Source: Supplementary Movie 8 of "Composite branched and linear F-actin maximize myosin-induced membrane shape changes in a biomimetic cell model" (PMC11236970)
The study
The authors build a cell-free model of the cell cortex by enclosing purified actin, skeletal muscle myosin II and actin nucleators in giant lipid vesicles (liposomes). They compare branched actin (Arp2/3, activated by membrane-bound His-VCA), linear actin (membrane-bound His-mDia1) and mixtures. Myosin is held inactive by blebbistatin while the actin assembles; 405 nm light inactivates the blebbistatin and so switches myosin on.

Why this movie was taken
It is an example of a liposome with the mixed cortex (mDia1 25 nM, His-VCA 1.5 µM, profilin 0.1 µM; Arp2/3 probably 25 nM, as the movie's description seems to omit the value). Liposomes were kept in the dark for over 10 min, then given 405 nm light at each frame. Panels, left to right: membrane (fluorescent lipid), actin (rhodamine-actin), overlay (membrane green, actin magenta; overlap looks white). Spinning-disk confocal; the paper's time-lapses are of the liposome mid-plane. About 6 s between frames; printed clock 00:00 to 03:00 (min:s). Scale bar 10 µm. Parts of neighbouring liposomes are in view.

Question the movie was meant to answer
After myosin is switched on, does the distribution of actin or the shape of the membrane change, and if so where and when?

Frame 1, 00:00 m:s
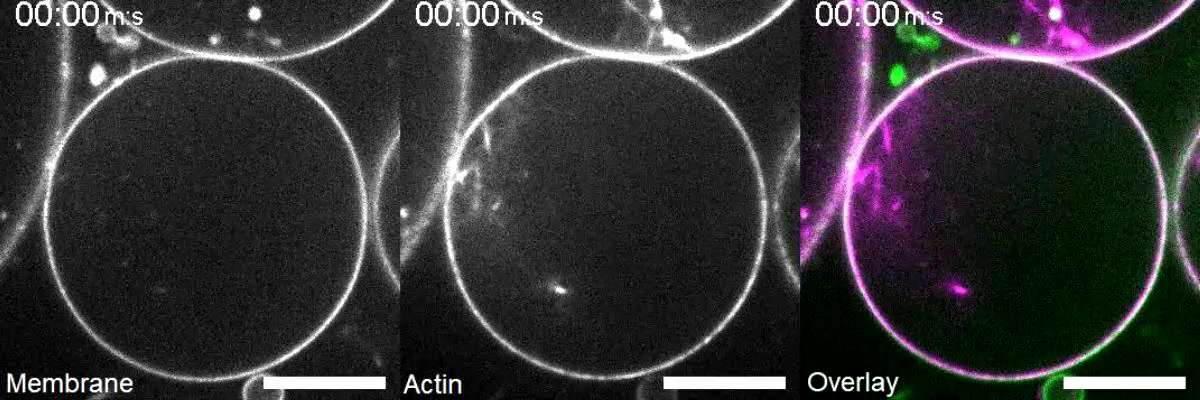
This liposome is a stripped-down cell cortex: a lipid bilayer about 26 µm across enclosing actin, myosin II and two membrane-anchored nucleation routes. His-VCA activates Arp2/3, which grows branches off existing filaments, while His-mDia1 elongates linear filaments, helped by profilin-bound actin. Together they should build a thin network attached to the inner leaflet. Skeletal myosin II, assembled into bipolar filaments, can slide and contract such a network, but blebbistatin has held it in a weakly actin-binding state during assembly. The 405 nm light now inactivates the drug, so the test is whether motor stress rearranges the actin, deforms the membrane, or both.

At this starting point the cortex has already assembled: actin follows the membrane around the whole circumference as a thin, unbroken shell. It is not perfectly uniform. Short bundles or clumps sit against or just inside the cortex on one flank, within a faint actin haze, and another speck lies deeper in the lumen. These probably formed during assembly, so they cannot be credited to light-triggered contraction. The membrane is smooth and nearly circular, with no blebs or inward folds, so any cortical stress is either small or balanced by membrane tension. The extra brightness where neighbours touch partly reflects two apposed shells.

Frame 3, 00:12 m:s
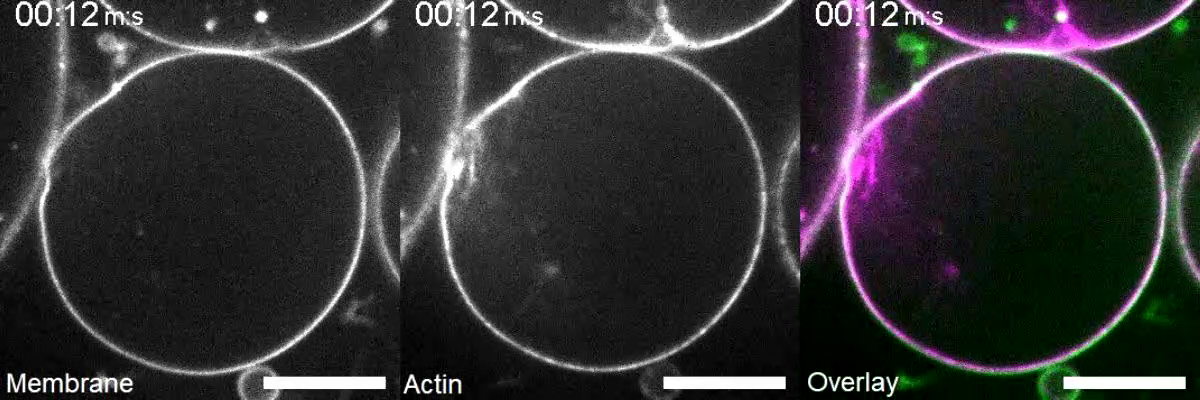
Myosin is now probably pulling on the cortex, and both actin and membrane respond within about 12 s, with bending only on the flank that already held the actin clumps. There the separate bundles draw together into a denser cluster against the cortex, while the surrounding haze thins. The membrane beside them starts to flatten by 6 s. By 12 s it has lost its outward curve, with a concave kink at its upper end and a shallow notch just below the cluster.

Because the nucleators tether actin to the bilayer, contraction between attachment points could bend the membrane inward. Much of the flattened stretch faces the gap between neighbours, so a simple push from one is unlikely, although adhesion at the contact may help shape the notch. Elsewhere the outline stays round and the actin shell unbroken, but not unchanged: on the far upper arc actin has already dropped by about a fifth over unchanged bilayer. So the far cortex begins to thin while the clumps gather. The deeper speck dims and shifts slightly toward the cluster, but it may simply be leaving focus.

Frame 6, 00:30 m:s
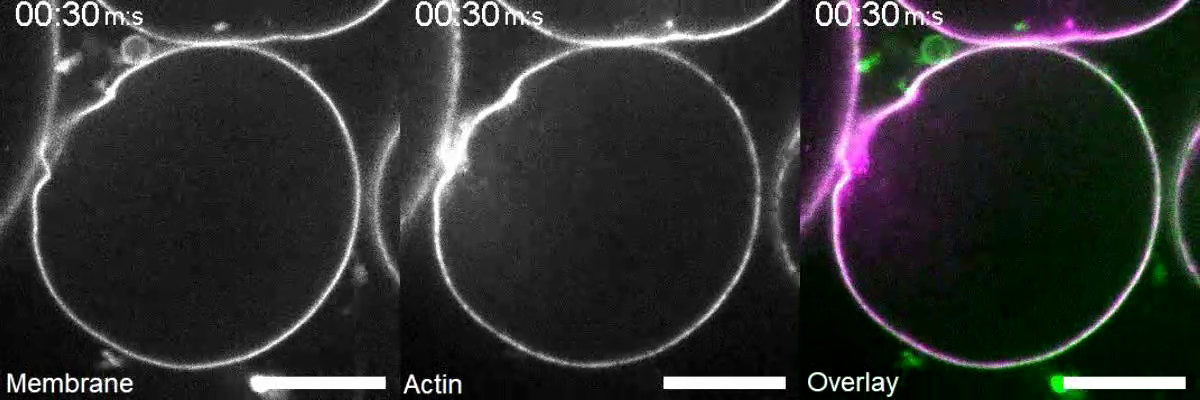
Actomyosin contraction compacts the actin into one focus, and the cortex next to it now starts to flow in. By 18 s the separate bundles are merging. By 30 s they form a single dense mass pressed against the cortex, with its loose inner strands drawn in. Faint patches in the actin shell slide toward this mass at roughly 0.04 to 0.07 µm/s along the near lower side, and also from the upper side. Because they converge from both sides, the liposome is not merely rotating. This is what motors sliding filaments in a connected network would do, though drug-free myosin is inferred, not seen.

The membrane follows in steps. The upper kink deepens as actin thickens on its inner face. The lower notch nearly flattens at 18 s, then sharpens into a small infolding by 30 s. Both bends flank the cluster, fitting a pull through membrane-anchored filaments, although adhesion to the neighbour may hold the contact in place.

Elsewhere the outline stays round and the shell unbroken, but the far upper arc has lost about 30% of its starting actin relative to membrane. The deep speck has gone, but its fate is unclear. The liposome above also loses a loose actin cluster while its nearby membrane flattens, hinting at a similar response.

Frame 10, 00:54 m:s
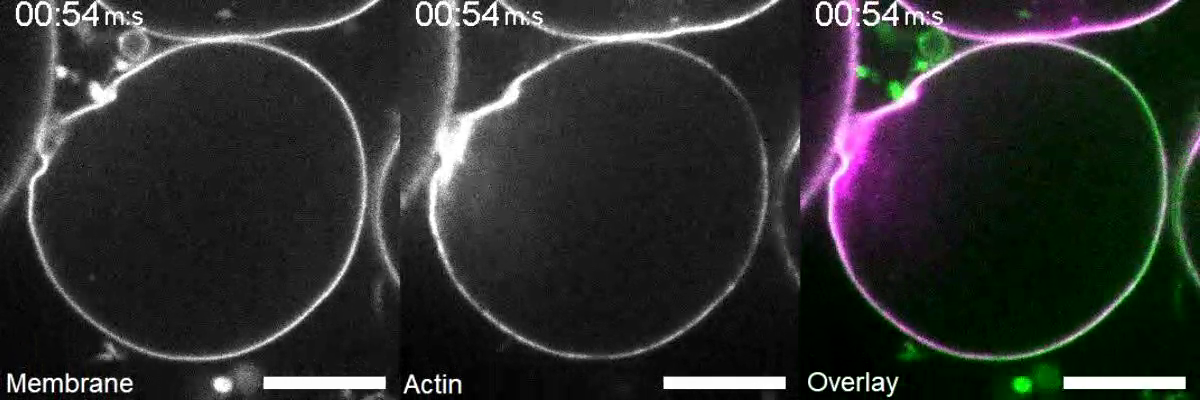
The cortex is now becoming polarised by flow: actin streams along the membrane toward the contracting flank from both sides and tears open on the opposite one. Patches on the lower side slide at about 0.07 to 0.1 µm/s, and those on the upper side move the opposite way around the rim at about 0.03 µm/s. Flow has also spread to the lower far side, where patches had hardly moved at first. The far upper arc, already thinning, falls to about 40% of its starting actin by 54 s, with a nearly actin-free gap about 4 µm long over intact bilayer. Converging flow is hard to explain by bleaching and fits myosin pulling a connected network whose anchors probably slide in the fluid bilayer or release; local disassembly could add to the loss. In emulsion droplets, myosin drives similar cortical flow into a polar cap, at about 1 to 4 µm/min (PMC3996625).

The cluster extends past the lower notch, and a diffuse actin glow strengthens beside it in the lumen, probably detached filaments or out-of-focus cortex. The upper kink sharpens into a step, and the lower notch becomes a tighter S-shaped fold. Between them, from about 42 s, a small actin-filled pocket stays against the neighbour while the membrane beside it is drawn inward. The liposome also widens by nearly 1 µm, probably as the far side loses its contractile shell.

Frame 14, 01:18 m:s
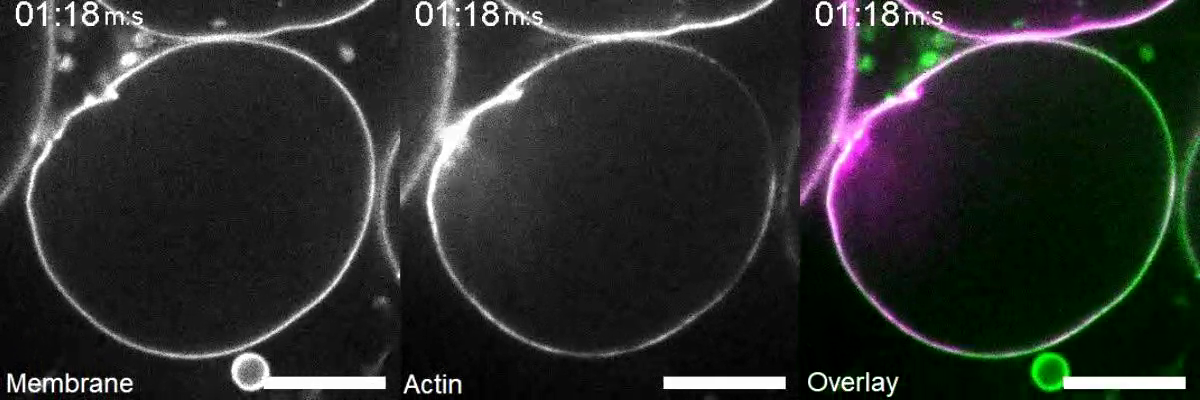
Cortical flow keeps clearing the far side, even though the lower fold lets go for now. The actin-poor gap on the far upper arc lengthens from about 4 to 10 µm, and actin there drops to about a fifth of its starting level over intact bilayer. The shell ends abruptly at the edge of this gap, and that edge retreats down the far side as patches on the lower side move toward the cluster, slowing from about 0.08 to 0.05 µm/s. An edge that moves with the patches suggests a torn sheet being reeled in, with some disassembly possible.

On the contracting flank the fold is still clear at 60 s. By 66 s it has opened into a blunt corner, and the pocket against the neighbour is no longer separate, so the inner membrane runs almost continuously from the upper step to the lower side. The step persists with dense actin on its inner face. The compact actin mass shrinks by about a fifth, while the luminal glow stays nearly steady. Probably some nucleator-membrane links slip or filaments break under load; altered adhesion, or the fold tilting out of the focal plane, could look the same. The liposome widens by about another 0.9 µm while its height hardly changes.

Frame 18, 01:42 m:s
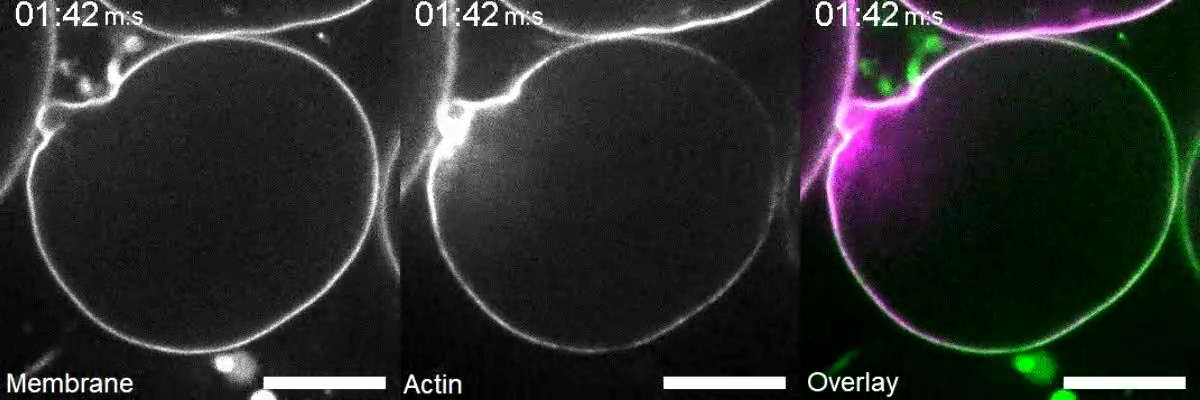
Contraction bends the membrane strongly again while the actin shell keeps draining toward this flank. Little changes in shape until 01:24. At 01:30 the inner membrane line breaks open beside the neighbour, where a pocket had been visible until 01:00, and a lobe about 2-3 µm wide is left there. The membrane between step and lobe becomes a straight shelf, then slightly concave by 01:42. Its middle moves in by only a few tenths of a micrometre, so the sudden event is mainly the reopening of the lobe. By 01:42 the lobe has rounded up, with a narrowed base and dense actin around a dimmer centre.

Tension may have built up until an anchor or contact yielded, with adhesion holding the lobe while cortex is drawn in around it. A small tilt bringing the lobe back into focus could contribute. A pressure-driven bleb is possible, but the abundant actin argues against simple membrane-cortex detachment.

The actin mass regrows and the luminal glow beside it strengthens. On the far side the nearly bare arc lengthens to about 13 µm and its lower edge reaches the equator, where actin falls from about half to a quarter of its starting level. Actin-free lipid still sits outside the step, now longer; it could be expelled membrane or pre-existing debris.

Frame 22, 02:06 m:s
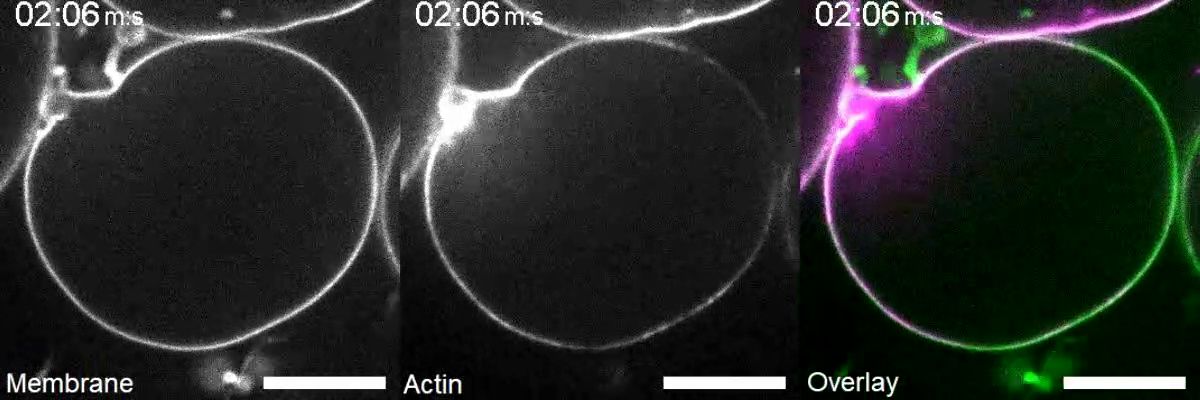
Actomyosin contraction passes its peak here: the cortex stays strongly polarised, but the pull on the membrane begins to ease. The actin mass at the lobe and the luminal glow beside it are greatest near 01:48 and then fade a little by 02:06. Over the same 24 s the actin-lined shelf shifts outward by about 0.6 µm, more than the liposome as a whole moves. Motor pull is therefore probably losing some ground to membrane tension, internal pressure or adhesion.

One edge behaves differently. Below the lobe the membrane advances into the lumen by nearly 1 µm, mostly by 01:54, with dense actin on its luminal side. By 02:06 it forms a short oblique infolding that partly separates the lobe from the main lumen. This fits flowing cortex drawing in anchored membrane. Patches on the lower side still move toward the cluster, at roughly 0.05 µm/s, so transport continues after the main bending has stopped. The lobe stays connected, and actin still fills or lines it.

The far upper arc remains nearly bare and intact, and actin at the equator thins to about a fifth of its starting level. The actin-free lipid outside the step now looks like a strand attached to it; attachment favours membrane drawn out there, but adhering debris remains possible.

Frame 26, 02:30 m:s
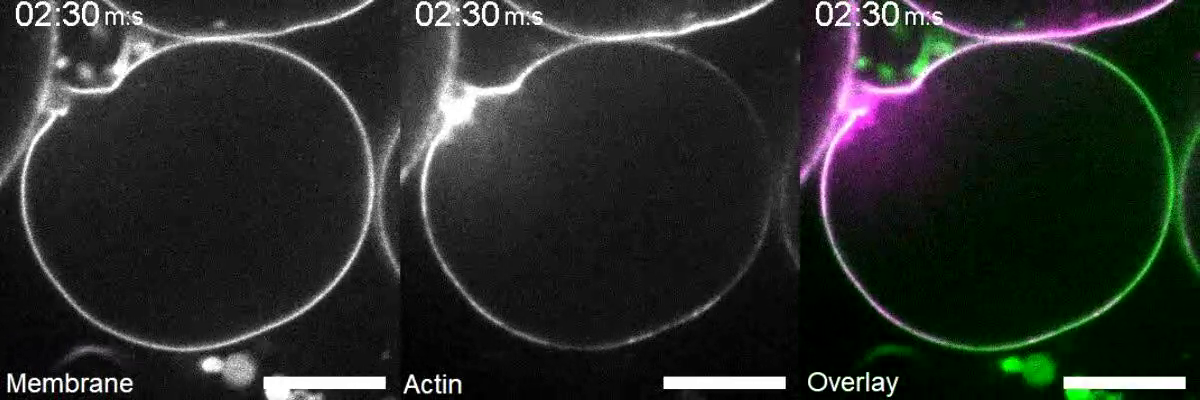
The contracted cortex broadly keeps its shape while its activity winds down. The actin-lined step and shelf keep their form, the shelf drifting outward by only about 0.3 µm, and the fold below the lobe no longer advances. The neck joining lobe to lumen stays open and rich in actin. The main local change is early: by 02:12 to 02:18 the small jog at the fold's base smooths out, so the lower membrane runs in one curve to the fold tip. Probably the anchored cortex has pulled out slack there or loosened a contact with the neighbour.

Actin around the lobe declines by about 15% and the luminal glow dims slightly, while patches in the lower shell still creep toward the cluster but slow to about 0.02 µm/s by the end. Fewer connected filaments left to pull on, exhausted ATP or a balanced load could each explain the slowing. The far upper arc shows no visible recovery, so any reassembly there is too slow to restore the shell.

The lipid strand at the step keeps changing shape, and beads appear beside it without actin. Since the shelf does not move with them, and similar loose lipid drifts elsewhere, adhering debris is now at least as likely as drawn-out membrane.

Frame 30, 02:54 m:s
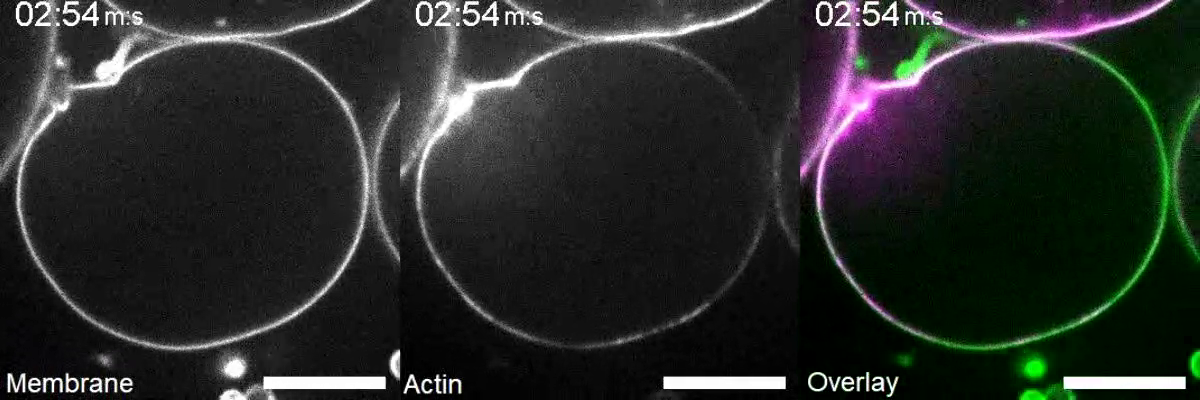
The contracted cortex stays polarised but its grip is loosening. By 02:42 the lower membrane, which had curved into the fold, straightens toward its tip and lies closer along the neighbour. The shelf loses its concavity and becomes nearly straight, ending in a sharper kink about 0.4 µm farther out. A straight span between two bends suggests an actin-lined membrane under tension, but the outward shift means inward pull on the shelf has eased slightly. Continued adhesion to the neighbour, as the liposome drifts toward it, could straighten the lower side without extra motor force.

The bulky actin mass at the neck thins and aligns with the membrane, losing about a quarter of its area, and the actin rim around the lobe fades. Filaments may compact, slide into the cortex or detach, and the lobe may also be leaving focus. The luminal glow dims further instead of gaining what the cluster loses. Cortical flow has nearly stopped: patches on the lower side shift by no more than about 0.01 to 0.02 µm/s. The far upper arc remains actin-poor with intact, round bilayer. The outer lipid still touches the kink without actin, so whether it is debris or drawn-out membrane remains unresolved.

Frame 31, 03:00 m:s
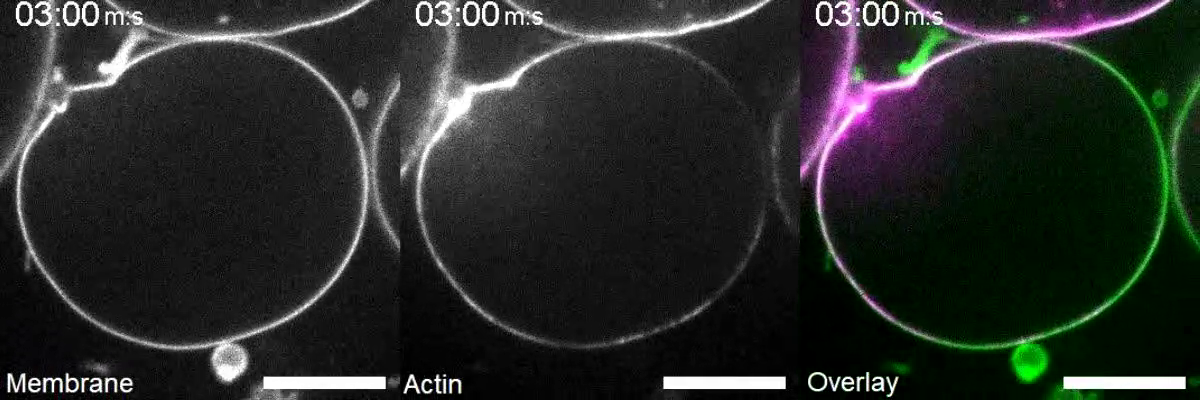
The cortex keeps its contracted, polarised form over this last 6 s. The shelf, kink and fold keep their shape, dense actin still lines them beside a weakened luminal glow, and the far upper arc remains actin-poor over round, intact membrane. A small actin-free vesicle touches the lower membrane from outside without denting it, so it is probably just drifting debris.

Lower on the far side, sparse actin patches show no clear slide in this short step. They are not fixed remnants, however: comparable patches on the lower side have travelled 6 to 9 µm along the membrane toward the cluster since the first half minute, slowing to nearly nothing. Motor force therefore reached this part of the network for most of the movie, and its halt probably reflects fading contraction, lost connections or balanced load.

In this liposome, then, actin flows to one side and the membrane bends sharply only there, beginning within 12 s, with a lobe reopening at 01:30 and the bending easing after about 01:54. Myosin pulling an anchored, connected network fits best, but adhesion to the neighbour probably helped shape the folds, and this movie contains no dark or myosin-free control to isolate the motor's role.

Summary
This liposome is a minimal cortex. Membrane-bound VCA (through Arp2/3) and mDia1 build branched and linear actin on the inner leaflet, and myosin II, freed from blebbistatin by 405 nm light, can then contract it. At 00:00 actin forms a continuous shell beneath a round membrane, with bundles on one flank. By 00:12 these bundles gather, the membrane beside them flattens and the opposite arc already thins. By 00:30 they form one dense focus between two inward bends. Cortical actin then flows toward this focus from both sides, fastest at about 0.1 µm/s between 00:30 and 01:10, and the far upper arc tears open into an actin-free gap over intact bilayer. A pocket beside the neighbour closes by 01:06 and reopens at 01:30 as a lobe beside an actin-lined shelf. The actin mass peaks near 01:48; afterwards it shrinks, the shelf drifts outward and the flow nearly stops by 02:30, but polarity remains. The simplest reading is that motors reel a connected network toward its densest region and bend the membrane through the nucleator anchors.

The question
Yes, both change. Actin shifts from an almost complete shell (00:00) to a cluster on one flank (00:30). The far upper arc is down about 20% at 00:12, 60% at 00:54 and 80% by 01:18, without recovery; its nearly bare stretch grows from about 4 µm (00:54) to 13 µm (01:42). Sharp membrane bending stays on the cluster's flank: it starts by 00:06 to 00:12, deepens by 00:30, partly releases at 01:06, returns at 01:30 and eases slowly after about 01:54. The whole liposome also widens from nearly circular to about 10% wider than tall by 01:42, while the far side stays smoothly curved. Where and when are clear, but why only partly: myosin is unlabelled, a neighbour adjoins the site, and this movie has no dark control. In the paper's myosin series (Movie 1), actin in one liposome, presumably the myosin-free one, hardly changes over 2 min of the same light. Another mixed liposome (Movie 6) deforms where no neighbour is seen touching, so contact is not required.

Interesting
1. The cortex flows toward the flank that already held bundles. Pre-existing density may set the direction of symmetry breaking, although that flank also adjoins a neighbour. I am sure of the flow, moderately sure of its cue. Myosin-driven cortical flow that slows as the cap contracts also breaks symmetry in emulsion droplets (PMC3996625). Test: map actin before activation in many isolated liposomes and compare with the final cluster position.

2. The membrane does not follow the actin smoothly: transport is steady, but the pocket beside the neighbour closes at 01:06 and reopens at 01:30. Tension may build until anchors or an adhesion yield, or the pocket may tilt through the focal plane. I am fairly sure of the changes, unsure of the cause. Test: fast 3D imaging with labelled VCA and mDia1, varying anchor density and membrane tension.

3. Contraction fades although the light stays on. Flow, cluster size and the luminal glow all decline after about 01:50, and the bare arc is not rebuilt. The network may have been torn and used up, ATP may run low, or the cluster may leave focus. Confidence in the cause is low. Test: vary ATP supply and anchor density, and take 3D stacks to follow total actin in the cluster.

